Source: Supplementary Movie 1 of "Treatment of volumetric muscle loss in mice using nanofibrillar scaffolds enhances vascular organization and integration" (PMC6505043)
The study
The authors grow mouse C2C12 myoblasts on strips of collagen nanofibrils that are either randomly oriented or aligned, let them fuse into multinucleated myotubes, and in some constructs add human microvascular endothelial cells. They compare the constructs in culture and after implantation into injured mouse leg muscle.

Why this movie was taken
It is part of the contraction test in culture. It shows a construct with endothelial cells on a randomly oriented scaffold at day 9 (5 days of differentiation, then 4 days with endothelial cells). Platinum electrodes deliver 0.8 ms, 50 V pulses at 1 Hz, at 37 °C. Single bright-field view, greyscale, with no fluorescent marker. The edge of the construct is at the far right. The methods give 25 frames per second and 10-s recordings; this file has 96 frames, so its exact time span is unsure. No clock or scale bar is visible in the frames supplied.

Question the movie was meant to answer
Does the construct move in response to electrical pacing, and if so where, how much, in which direction and with what coordination?

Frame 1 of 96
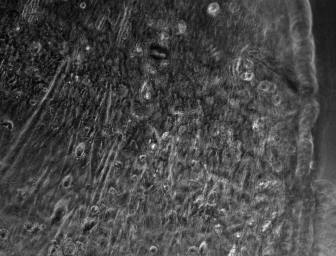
This construct is a sheet of engineered muscle, in which C2C12 myoblasts have had five days to fuse into multinucleated myotubes on randomly oriented collagen nanofibrils, followed by four days with endothelial cells. In mature myotubes generally, a brief field pulse depolarises the membrane and fires an action potential; Cav1.1 voltage sensors in the membrane then open RyR1 channels in the sarcoplasmic reticulum, and the released calcium lets myosin pull on actin. SERCA pumps calcium back, so 1 Hz pacing should give separate twitches rather than a fused tetanus. Unlike heart cells, mature myotubes are not expected to pass excitation to one another, so any synchrony would come from the shared pulse, with the matrix spreading force between cells.

Away from the free edge, long, roughly parallel strands run obliquely and are probably myotubes or bundles of them, locally aligned despite the random scaffold, although folds in the collagen could look similar. Toward the edge the tissue is more disordered, and the border is thick and creased. The scattered round, refractile bodies are probably loosely attached or dying cells; endothelial cells cannot be identified without a marker. One frame cannot tell rest from contraction, so this serves only as the positional reference for judging whether paced myotubes move the sheet.

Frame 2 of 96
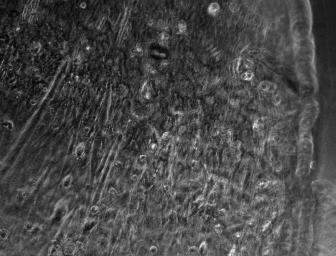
The muscle sheet holds its position over this single interval. The oblique strands, the rounded cells near the edge and the creased border all keep their places relative to one another, with no shortening along the strands and no inward pull on the free margin beyond flicker.

The myotubes are therefore probably between twitches, with calcium low and few myosin heads cycling, or they are holding a steady tension that a still sheet would not reveal. If frames are 40 to 100 ms apart, most neighbouring pairs at 1 Hz should fall in the quiet part of the cycle, because the twitch of a cultured myotube typically occupies only a fraction of a second. The stillness therefore says nothing yet about whether these cells respond to pacing, but it does set a noise level against which a real contraction can be judged.

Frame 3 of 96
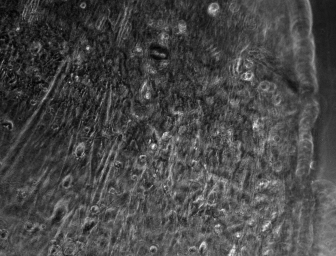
The muscle sheet is still at rest, or at a constant tension, for a second interval. In the disordered tissue between the oblique strands and the free margin, the short fibre-like streaks, the bright rounded cells and the creases keep their spacing to within the flicker. The long strands do not shorten, and the border is not drawn inward.

If any myotubes here are being excited, their force is too small, or too well balanced by neighbours pulling in other directions and by the stiffness of the collagen, to shift the sheet. The simpler reading is that no twitch falls in this interval. Three frames probably cover only a small part of a one-second pacing cycle, so this quiet stretch neither supports nor weakens a response to the pulses. It does suggest that slow drift of the construct is negligible on this timescale, so a sudden coordinated shift would stand out.

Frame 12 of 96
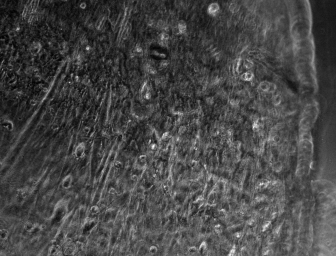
The muscle sheet begins its first contraction at the very end of this stretch. It stays quiet up to frame 11; then by frame 12 the rounded cells, the creased border, the fold and the oblique strands all shift together within a single frame. The step is only a percent or two of a rounded cell's width, so it looks more like a shimmer of texture than a pull.

The tissue slides mainly along the free margin and slightly inward, close to the line of the oblique strands, which is where myotubes lying along those strands should draw it. A shared start across the view is what one field pulse reaching many myotubes at once would give: their membranes fire together, calcium leaves the sarcoplasmic reticulum, and myosin loads the collagen. One frame cannot yet exclude a jolt to the dish; a twitch should build for several more frames and then relax. At 25 frames per second, the quiet before it lasted about 0.4 s.

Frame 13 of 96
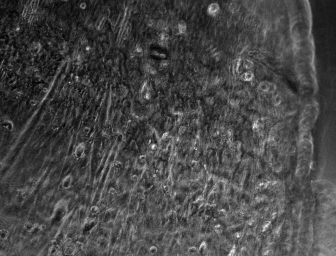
The muscle sheet is still contracting, and the shift that began at frame 12 grows by more than half over this interval. All parts of the tissue move the same way, sliding along the free margin with a slight inward component, but not by the same amount: the border and fold travel clearly farther than the interior around the oblique strands.

That difference matters. If the whole dish were merely nudged, every part of the view would move equally, whereas shortening myotubes should move loosely held tissue most. The free margin is anchored on one side only, so it probably yields more to the same pull. Force is therefore probably still rising, as calcium-activated myosin stretches the collagen in series with it. The shared timing suggests one pulse excited the myotubes together; no wave crosses the sheet at this frame rate. Relaxation should follow if this is a twitch.

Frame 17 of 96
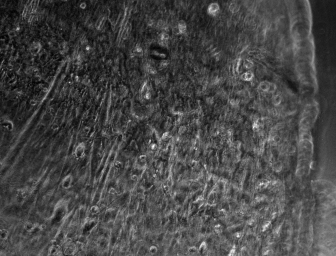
The muscle sheet completes the rise of a twitch and begins to relax. The shared slide along the margin peaks at frames 14 to 15, then more than half of it is undone by frame 17. Rise takes roughly 0.12 s and half-relaxation about 0.1 s at 25 frames per second, a course that fits myosin loading the collagen and then letting go as SERCA clears calcium and the stretched matrix recoils.

At the peak, the interior has moved by about 2% of a rounded cell's width and the border by 4 to 5%. The tissue shortens on average by only about 0.1%, and the axis of shortening lies within a few degrees of the oblique strands, while it lengthens slightly across them. That strengthens the view that the strands are, or contain, contracting myotubes, and it argues against a rigid jolt. The small size fits few strong myotubes, opposed pulls or a stiff scaffold, which this view cannot separate.

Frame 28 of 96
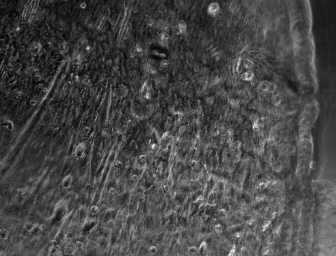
The muscle sheet finishes relaxing and then rests. After frame 17, the border, fold and strands continue back toward their starting places, and most of the twitch is undone by about frame 19. A slight sway follows, and by frame 28 the tissue has returned nearly to its resting position.

The fast part of the return fits calcium being pumped back into the sarcoplasmic reticulum, so that few myosin heads remain attached. The slower tail is probably the collagen and the cells settling, as viscoelastic tissue does after a load, although lingering tension in some myotubes would look similar. No second contraction interrupts the recovery, so the twitch was a single event with full relaxation rather than the start of a tetanus. One event does not yet show that the myotubes follow the pacing; for that it would have to repeat at the pulse interval.

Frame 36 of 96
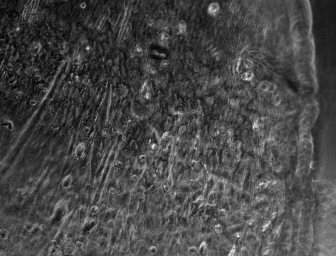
The muscle sheet rests between contractions. The tissue sways slightly, by about a quarter of the first twitch, and is back near its starting position by frame 36. The sway rises and falls gently over several frames, unlike the abrupt start at frame 12, so it is probably elastic settling, vibration or minor unsynchronised activity rather than a paced twitch.

The rest confirms that the myotubes relax fully enough to reset. With calcium low and the collagen recoiled, the next pulse would start from nearly the same length, which is what separate twitches at 1 Hz require. No spontaneous twitch appears in this gap, so any contraction that follows on schedule would be more likely to come from the pulse than from the cells' own activity. If 25 frames make one second, the next response is due about now.

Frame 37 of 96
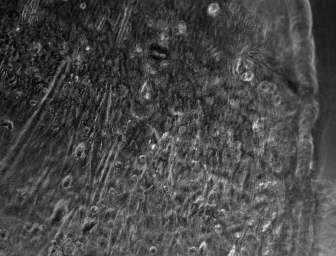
The muscle sheet contracts again, 25 frames after the first contraction began. Within one frame the border, fold, rounded cells and strands all shift in the same direction as before, along the margin and slightly inward, with the border moving most. The apparent loss of sharpness in fine texture near the margin comes with this small shift.

The repeat at a 25-frame interval is one second at the stated 25 frames per second, so the contraction matches the 1 Hz pacing. If the 96 frames covered 10 s instead, the interval would be about 2.6 s and would not fit. The myotubes are therefore probably following the pulses, each discharge firing their membranes and releasing calcium together. Their simultaneous start needs no coupling between cells, since the field reaches all of them. Other C2C12 myotubes also follow 50 V pulses at 1 Hz (PMC3534077).

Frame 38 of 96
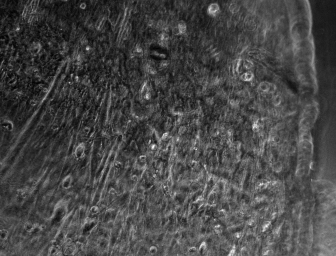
The muscle sheet is still shortening in its second twitch. From frame 37 to 38 the shared slide along the margin grows further, but by less than in the previous step, so the pull is approaching its peak. The fold and border again travel farther than the interior, in the same direction as in the first contraction.

That the same tissue moves the same way twice suggests that the same myotubes respond to each pulse and that their arrangement fixes the direction of pull. Random firing of different cells would be expected to change the pattern from beat to beat. The rise is slow compared with the 0.8 ms pulse, as expected when calcium release and crossbridge cycling follow a brief membrane trigger. Movement driven directly by the field should instead end with the pulse.

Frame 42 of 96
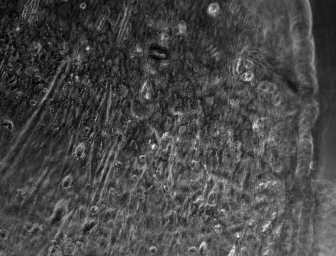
The muscle sheet reaches the peak of its second twitch at frame 39 and relaxes. By frame 42 it has given back nearly half of the movement, with the border, fold and strands returning together along the path they took out. The peak comes about 0.12 s after the last resting frame, much like the first.

The tissue again shortens by about 0.1%, along nearly the same axis as before, close to the oblique strands. Equal peaks suggest that each pulse excites a similar set of myotubes and releases a similar amount of calcium, with no sign yet of fatigue or build-up. Half-relaxation takes roughly 0.15 s, slightly slower than in the first twitch, which may only reflect a small shift in resting position. Recoil is passive: falling calcium ends the pull, and the strained collagen brings the tissue back.

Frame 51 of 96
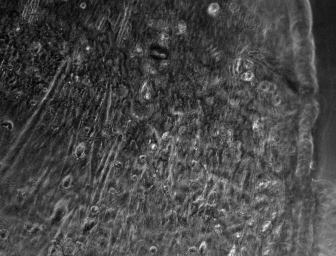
The muscle sheet completes most of its relaxation and returns to rest. The border, fold and strands lose much of the remaining shift by about frame 45, then sway slightly, and no new contraction begins. At frame 51 the tissue still sits a little beyond its position before the second twitch.

That offset could mean that the collagen is slow to recoil, that some myotubes keep a little tension, or that the construct is drifting in the bath; the movie cannot yet say which. The twitches stay separate, with more than half of each second spent near rest, so calcium is probably cleared well before the next pulse at 1 Hz. Myotubes here are therefore excitable and able to deform the matrix, though only slightly. The next contraction is expected near frame 62 if the cells keep following the pacing.

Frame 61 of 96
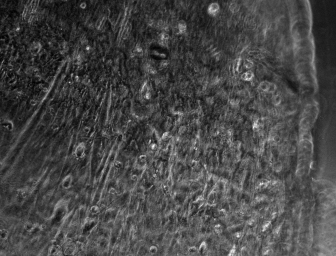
The muscle sheet rests for the whole of this interval, between paced contractions. Apart from a faint sway, the border, its small tag, the ring-shaped cells and the oblique strands hold their places, and by frame 61 nearly all of the second twitch has been undone. A small offset along the margin remains.

Rest here is part of the response: with 1 Hz pacing and a twitch lasting a few tenths of a second, myotubes should be quiet for most of each cycle. No spontaneous twitch fills the gap, so the contractions seen so far are tied to the pacing interval. The myotubes and other cells may still hold a steady tension, which would not show as movement. The rolled border might reflect such slow traction earlier in culture, but handling could have curled it just as well.

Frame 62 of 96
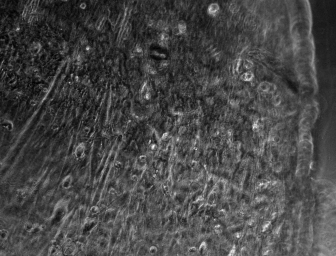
The muscle sheet starts its third contraction, again 25 frames after the previous one. All parts of the tissue jump together in one frame, along the margin and slightly inward, with the fold and border moving most.

Three onsets at exactly the pacing interval make a one-to-one response to the pulses the best reading: every pulse expected so far has produced a twitch, and none has come in between. C2C12 myotubes without extra treatment can respond to 1 Hz pulses with small, irregular movements (PMC5353687); here the movement is also small, but regular. The shared onset across the view, within about 40 ms, shows tight coordination. It probably comes from the common field rather than from cell-to-cell conduction, and the collagen then spreads the pull, so a moving spot need not lie over a contracting myotube.

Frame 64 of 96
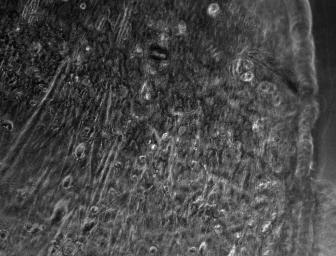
The muscle sheet carries its third twitch up to its peak. Over these two steps the shared slide grows and then levels off by frame 64, about 0.12 s after the last resting frame, with the border and fold displaced about half as far again, or more, as the tissue around the strands.

The shortening is again about 0.1% and again lies along the oblique strands, so direction and size are reproducible from pulse to pulse. At the peak, the myotubes' pull is presumably balanced by the stretched collagen and neighbouring tissue. The inner tissue, held on all sides, can develop tension with little movement, whereas the free border shows the same force more readily. Larger motion at the margin therefore does not mean that its myotubes are stronger.

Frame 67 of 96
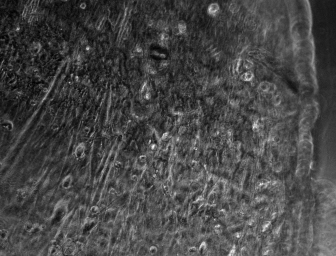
The muscle sheet begins to relax from its third twitch. From frame 64 to 67 the border, fold and strands turn back together along their outward path, and roughly two-fifths of the movement is undone.

The turn is smooth and simultaneous across the view, as expected if the myotubes were excited together and clear calcium at similar rates. Movement peaks roughly 0.1 s after onset and takes longer to decay than to rise, the usual asymmetry of a muscle twitch, in which calcium release and crossbridge attachment are quicker than reuptake and detachment. The timing closely matches the second twitch. Calcium itself is not visible here, so its part in the relaxation is inferred from muscle in general and from the time course.

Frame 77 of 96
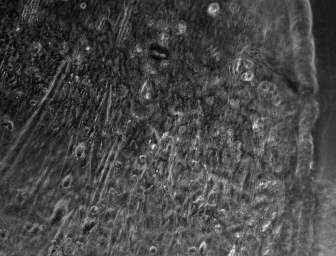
The muscle sheet finishes most of its third relaxation and rests. The border, fold and strands return quickly until about frame 70, then sway faintly and settle, with no new twitch.

The resting position has moved, however. The tissue now lies slightly farther along the margin than it did after the second twitch, in the same general direction as the contractions. Incomplete recoil of the collagen, a little tension kept between pulses, or slow drift of the construct could each do this; because much of the offset is similar across the view, drift probably contributes. No spontaneous twitch appears, although well-differentiated C2C12 myotubes often show them in other cultures. The endothelial cells would not be expected to add twitches, since their actomyosin pulls over minutes rather than fractions of a second.

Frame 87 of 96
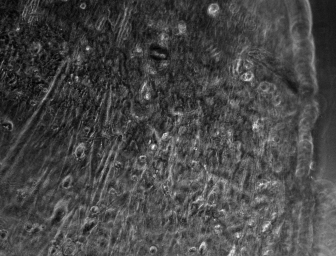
The muscle sheet rests until frame 86, then the myotubes start a fourth contraction at frame 87. The whole view again shifts together along the margin and slightly inward, with the fold and border moving most.

Onsets now lie at frames 12, 37, 62 and 87, exactly 25 frames apart, so four consecutive pulses have each produced one twitch. This is one-to-one capture at 1 Hz, with no skipped or extra beats. The response is coordinated across all the tissue in view, not confined to a few cells at the fold; loosely held tissue simply shows it more clearly. Each pulse probably fires many myotubes together, and the collagen joins their small pulls into one movement. Whether every strand contracts, or some are only towed, cannot be read from displacement alone.

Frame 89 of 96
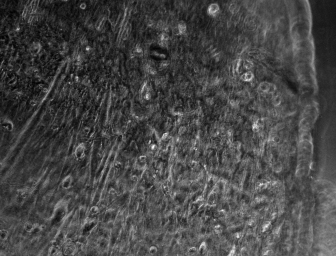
The muscle sheet is still contracting here, and the fourth twitch reaches its peak at frames 88 to 89. The tissue slides farther along the margin and slightly inward, then levels off; the change near the fold and in the small ring-like body comes with this pull.

The movement from rest to peak is close to that of the earlier twitches, and the tissue again shortens by about 0.1% along the axis of the oblique strands. Over four pulses there is therefore no clear potentiation or fatigue, as expected when 1 Hz leaves time for calcium to be pumped back and for the membranes to recover. The constant direction suggests a fixed arrangement of the same contracting myotubes. The small amplitude could reflect few well-formed sarcomeres, neighbours pulling against one another, or collagen that resists them.

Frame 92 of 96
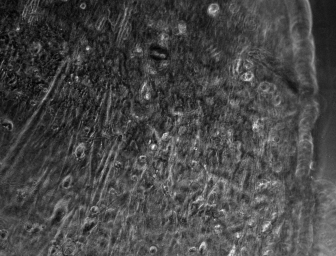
The muscle sheet is relaxing from its fourth twitch. From frame 89 to 92 the border, fold and strands move back together, undoing about two-fifths of the movement, along the same line by which they were pulled out.

The rate matches the second and third relaxations, so calcium clearance and elastic recoil are probably unchanged from beat to beat. The return is shared by interior and margin alike, which means that the pull is fading throughout the tissue rather than cells letting go one after another. About 3.6 s has passed since the first frame, with the pacing interval fixing the rate at 25 frames per second. In that time the sheet has answered each expected pulse once, weakly but with consistent direction and timing.

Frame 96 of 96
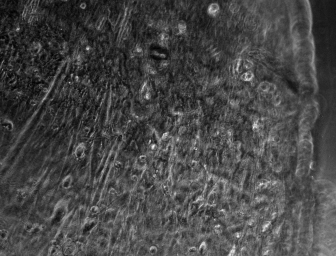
The muscle sheet ends the movie late in its fourth relaxation. From frame 92 to about 95 the tissue continues back and then nearly stops, slightly short of where it lay before this twitch and farther along the margin than at frame 1. The remainder is probably slow recoil plus gradual drift; retained tension is possible.

Over about 3.8 s, the myotubes in this region gave four small, separate twitches at 1 Hz, simultaneous across the view to within a frame. Each drew the tissue mainly along the free margin and slightly inward, least in the interior and most at the border, while the tissue shortened by about 0.1% along the oblique strands. The myotubes are therefore excitable and their force reaches the collagen. How many contract, and why they move it so little, would need calcium imaging and sarcomere staining. This single view cannot speak for the rest of the construct, nor show what the endothelial cells contribute.

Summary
This construct is a collagen sheet carrying C2C12 myotubes and endothelial cells. In mature myotubes generally, a field pulse fires an action potential, Cav1.1 opens RyR1, and the released calcium lets myosin shorten the sarcomeres until SERCA clears it. Myotubes are not expected to excite one another, so a shared pulse would have to synchronise them, while collagen spreads or absorbs their force.

The sheet gave four small twitches, starting at frames 12, 37, 62 and 87. The 25-frame interval is one second at 25 frames per second, so the file lasts about 3.8 s and each twitch matches one pulse of the 1 Hz pacing. Each took about 0.12 s to peak and roughly 0.1 to 0.15 s to relax halfway, with rest between. The movement is so slight that by eye it resembles a change in texture. Between twitches the resting position crept slightly along the margin, through slow recoil, retained tension or drift. Calcium was not imaged.

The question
Yes, the construct moves in response to pacing, though very little. All the tissue in view starts within one frame (40 ms) and moves the same way, mainly along the free margin and slightly inward, then returns. At the peak, the interior moves by about 2% of a rounded cell's width and the border by 4 to 5%; the tissue shortens by about 0.1% on average. Direction and size hardly change over four pulses, with no skipped or extra twitches. The uneven movement, the directional shortening and a return lasting a few tenths of a second argue against a simple jolt of the dish. No unpaced recording is shown here, so the link to the pulses rests on the matching interval. The movie cannot show absolute distance or force, which strands contract and which are towed, how the rest of the construct behaved, or what the endothelial cells add.

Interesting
First, the axis of shortening lies within several degrees of the oblique strands in all four twitches, although the nanofibrils are random (for example frames 11 to 14). Neighbouring myotubes may have aligned one another, so that their pulls add up locally. The match is clear; that the strands are myotubes is probable. Myosin heavy chain and α-actinin staining, with calcium imaging under pacing, would test it.

Second, the free border moves about twice as far as the far interior (frames 36 to 39). It is probably less restrained rather than stronger, but towing by tissue beyond the view could contribute. Mapping traction force, or releasing another edge and repeating the pacing, would help.

Third, round, refractile cells are scattered across the sheet and are carried along with each twitch rather than left behind, so they are probably attached. They could be dying cells, unfused myoblasts or poorly spread endothelial cells. I am confident only that they are rounded and move with the tissue. Viability dye, cleaved caspase-3, CD31 and desmin would separate these possibilities.

